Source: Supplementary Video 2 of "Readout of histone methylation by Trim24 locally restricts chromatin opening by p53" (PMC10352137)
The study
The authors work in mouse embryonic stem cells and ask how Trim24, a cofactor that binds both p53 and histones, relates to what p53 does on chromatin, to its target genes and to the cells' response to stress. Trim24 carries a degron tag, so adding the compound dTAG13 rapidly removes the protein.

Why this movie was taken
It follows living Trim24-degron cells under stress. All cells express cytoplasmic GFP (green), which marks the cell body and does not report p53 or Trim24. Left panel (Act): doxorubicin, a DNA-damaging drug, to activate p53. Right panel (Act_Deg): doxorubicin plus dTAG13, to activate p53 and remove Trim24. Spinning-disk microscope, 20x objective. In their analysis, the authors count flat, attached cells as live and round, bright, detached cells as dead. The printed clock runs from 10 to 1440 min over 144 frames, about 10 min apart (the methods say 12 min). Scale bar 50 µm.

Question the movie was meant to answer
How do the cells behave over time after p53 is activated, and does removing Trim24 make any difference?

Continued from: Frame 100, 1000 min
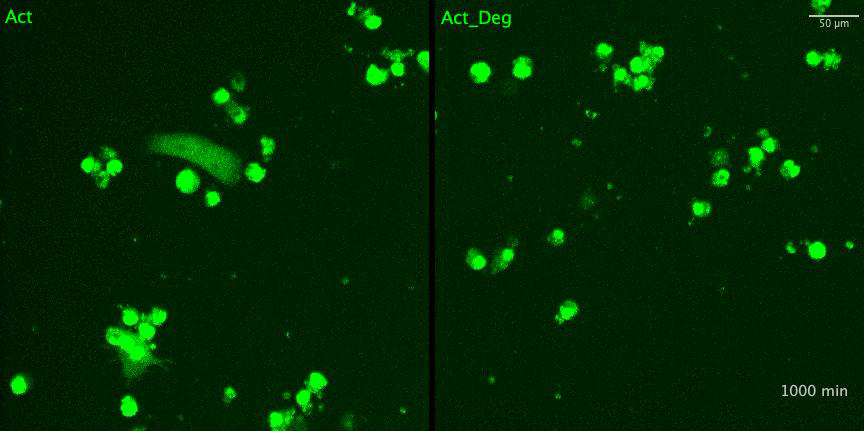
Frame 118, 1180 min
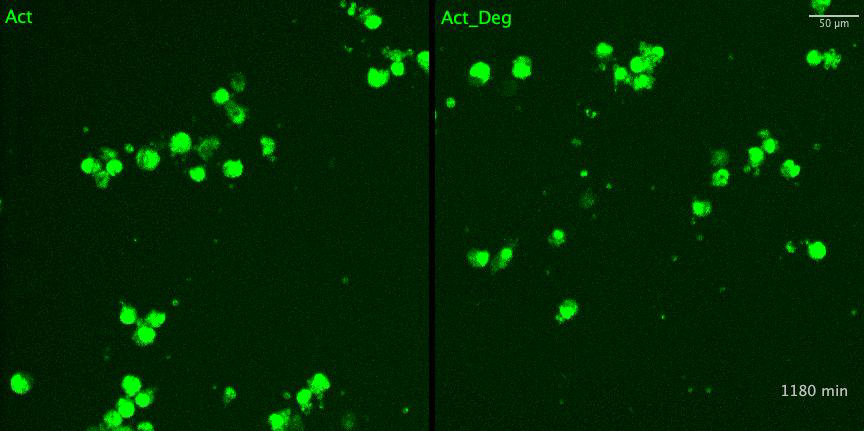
Cells with Trim24 now also reach the end of visible attachment after about nineteen hours of doxorubicin: no clearly spread cell remains in either condition. In Act, a border appears across the arc by 1020 min, supporting two cells. One contracts into a smooth, bright ball between 1040 and 1050 min, while its partner stays flat and keeps changing shape until 1130. The partner then rounds up within 10 min, with one brief bulge and little debris. These late cells thus let go by rapid rounding rather than by breaking into many blebs.

The first ball keeps its GFP until 1140 min, then loses roughly three quarters of it by 1150 and becomes a dim, ragged remnant. Its membrane probably ruptured, about 100 min after it rounded; apoptotic cells that no phagocyte removes commonly progress to such secondary necrosis (PMC8720079). The partner's ball still holds GFP at 1180.

The lower fan-shaped cell crawls roughly 60 µm toward the field edge by 1060, leaving three round bodies behind, so its motility machinery still works. Only rounded bodies remain visible there later; it may have left or died.

In Act_Deg, nothing re-spreads. The two conditions thus converge, supporting Trim24 loss as mainly hastening death, although survivors may lie outside this small field.

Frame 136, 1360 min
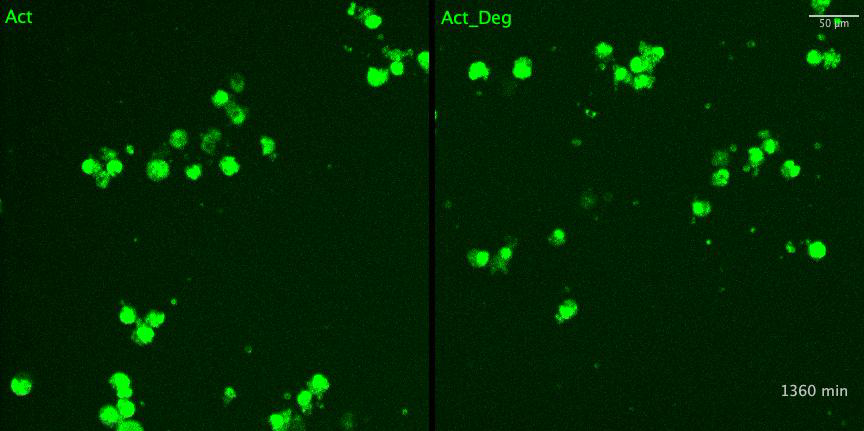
Both populations remain rounded and detached, so neither recovers after more than 22 hours of doxorubicin, and what follows is mostly change in dying or dead cells. In Act, the ball formed by the last flat cell of the upper cluster stays plump and dims only slightly from 1240 min. Between 1270 and 1280 it suddenly shrinks and loses about half its GFP, then holds steady. Its membrane probably failed and let GFP leak out, more than two hours after it rounded, as in secondary necrosis of unengulfed apoptotic cells; its neighbours keep their signal at that moment, so a focus shift is unlikely. Its round neighbour drifts only slightly and looks grainier.

The lower Act group, by contrast, keeps rearranging: its bodies bunch together at the field edge, and the upper ones shift by 10–15 µm between 1330 and 1340 min while nearby remains hold still. A living cell at or beyond the edge may be pulling them, which keeps survival of the migrating cell possible.

In Act_Deg, most bodies stay in place and nothing re-spreads. The conditions remain converged here, so Trim24's visible effect is on when cells die.

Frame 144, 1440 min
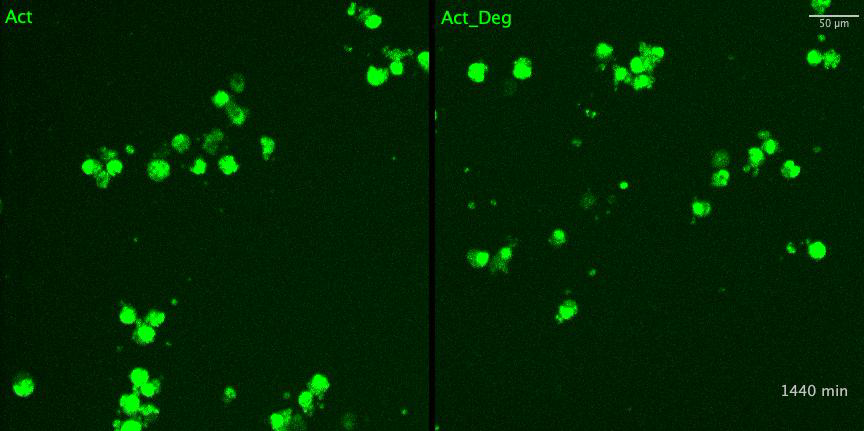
Both populations end the day rounded and detached, and no cell re-spreads after 24 hours of doxorubicin. In Act, the lower group makes one last move: its upper bodies swing back by nearly 20 µm between 1360 and 1370 min, then stay nearly in place. The trio just above does not move, so a local pull from an unseen cell is more likely than general flow. The halt could mean this cell died, let go or moved away, so its survival remains open. A dim, ragged body beside the group from about 1370 may be a fragmenting member or newly exposed remains.

In Act_Deg, a small bright body travels nearly straight through the stationary dead cells at roughly 5 µm/min from 1400 min, probably a detached fragment carried by the medium.

Overall, cells without Trim24 lost attachment by about 7 hours, against about 19 with it. In the study's companion recording without doxorubicin, cells with or without dTAG13 stay attached and grow into colonies over 24 hours, so Trim24 loss alone does not explain these deaths. The contrast fits Trim24 restraining p53-driven death, but small single fields without p53-deficient cells cannot prove that, and doxorubicin can also kill mouse embryonic stem cells without p53 (PMC8622856).

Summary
Doxorubicin damages DNA. From other work, this stabilises p53, which can switch on arrest, repair or death genes. Whether a cell stays attached depends on adhesions and cytoskeleton, which apoptotic caspases dismantle. In both conditions, stem cells crawled, spread and joined for about three hours; one spread cell or group member then collapsed in each, by 200 min in Act_Deg and 230 min in Act.

Without Trim24, losses then came quickly. Cells went from spread to blebbed within 10–20 min, probably by apoptosis, and by 410 min no clearly spread cell remained. With Trim24, some cells died from 230 min onward, but others re-spread, migrated and regrouped past 800 min. Several later rounded up smoothly; the last flat cell of the upper group did so at 1130–1140 min, and none was clearly spread at 1180. One migrating cell may have left the field. Neither population recovered by 1440 min, so Trim24 loss mainly went with earlier, more synchronous death.

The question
After doxorubicin, cells in both conditions first stay attached and motile, then round up and detach; those lacking Trim24 do so much sooner. At 10 min both populations are largely spread. At 360 min few attached cells remain in Act_Deg while many persist in Act; at 590 and 860 min only Act has clearly spread cells, and by 1440 min both are rounded.

The movie clearly shows different timing in these fields, but answers the question only partly. Each condition has one small field. The companion movie supplies the undamaged controls: with DMSO or dTAG13 alone, cells stay attached and their colonies grow over 24 hours, so the deaths here need doxorubicin. No p53-deficient control is shown, and GFP reports neither p53 nor Trim24. Doxorubicin can kill naive mouse embryonic stem cells without p53, and p53-dependent death can come about 8 hours earlier than p53-independent death (PMC8622856). Restraint of p53-driven killing by Trim24 is therefore a plausible interpretation of the earlier deaths, not a demonstration.

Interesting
Touching neighbours died hours apart: in Act, a group member collapsed by 540 min beside a cell that stayed spread. Individual p53 dynamics or apoptotic thresholds may differ. The asynchrony is clear, its cause a guess. Live p53 and caspase reporters, with tracking from before treatment, could test this.

Some late Act cells rounded smoothly, with little of the blebbing of early deaths (860–950 min, and again at 1050 and 1140). Prolonged damage may weaken adhesion before apoptosis, or these cells may be arrested in mitosis. I am confident of the shape difference, but its cause is a guess. Adhesion, chromatin and caspase markers, with a caspase inhibitor, would separate these.

Rounding and membrane failure were separate steps. The last two upper Act cells kept their GFP for about 100 and 140 min after rounding, then lost roughly three quarters and half of it within 10 min; one Act_Deg body lost about a quarter in one step at 580–590 min. Other rounded bodies kept GFP to 1440 min, so some may have stayed sealed long after detachment, which matters when round is counted as dead. The steps are clear; viability before them is unknown. Propidium iodide, annexin V and drug-washout regrowth would test it.

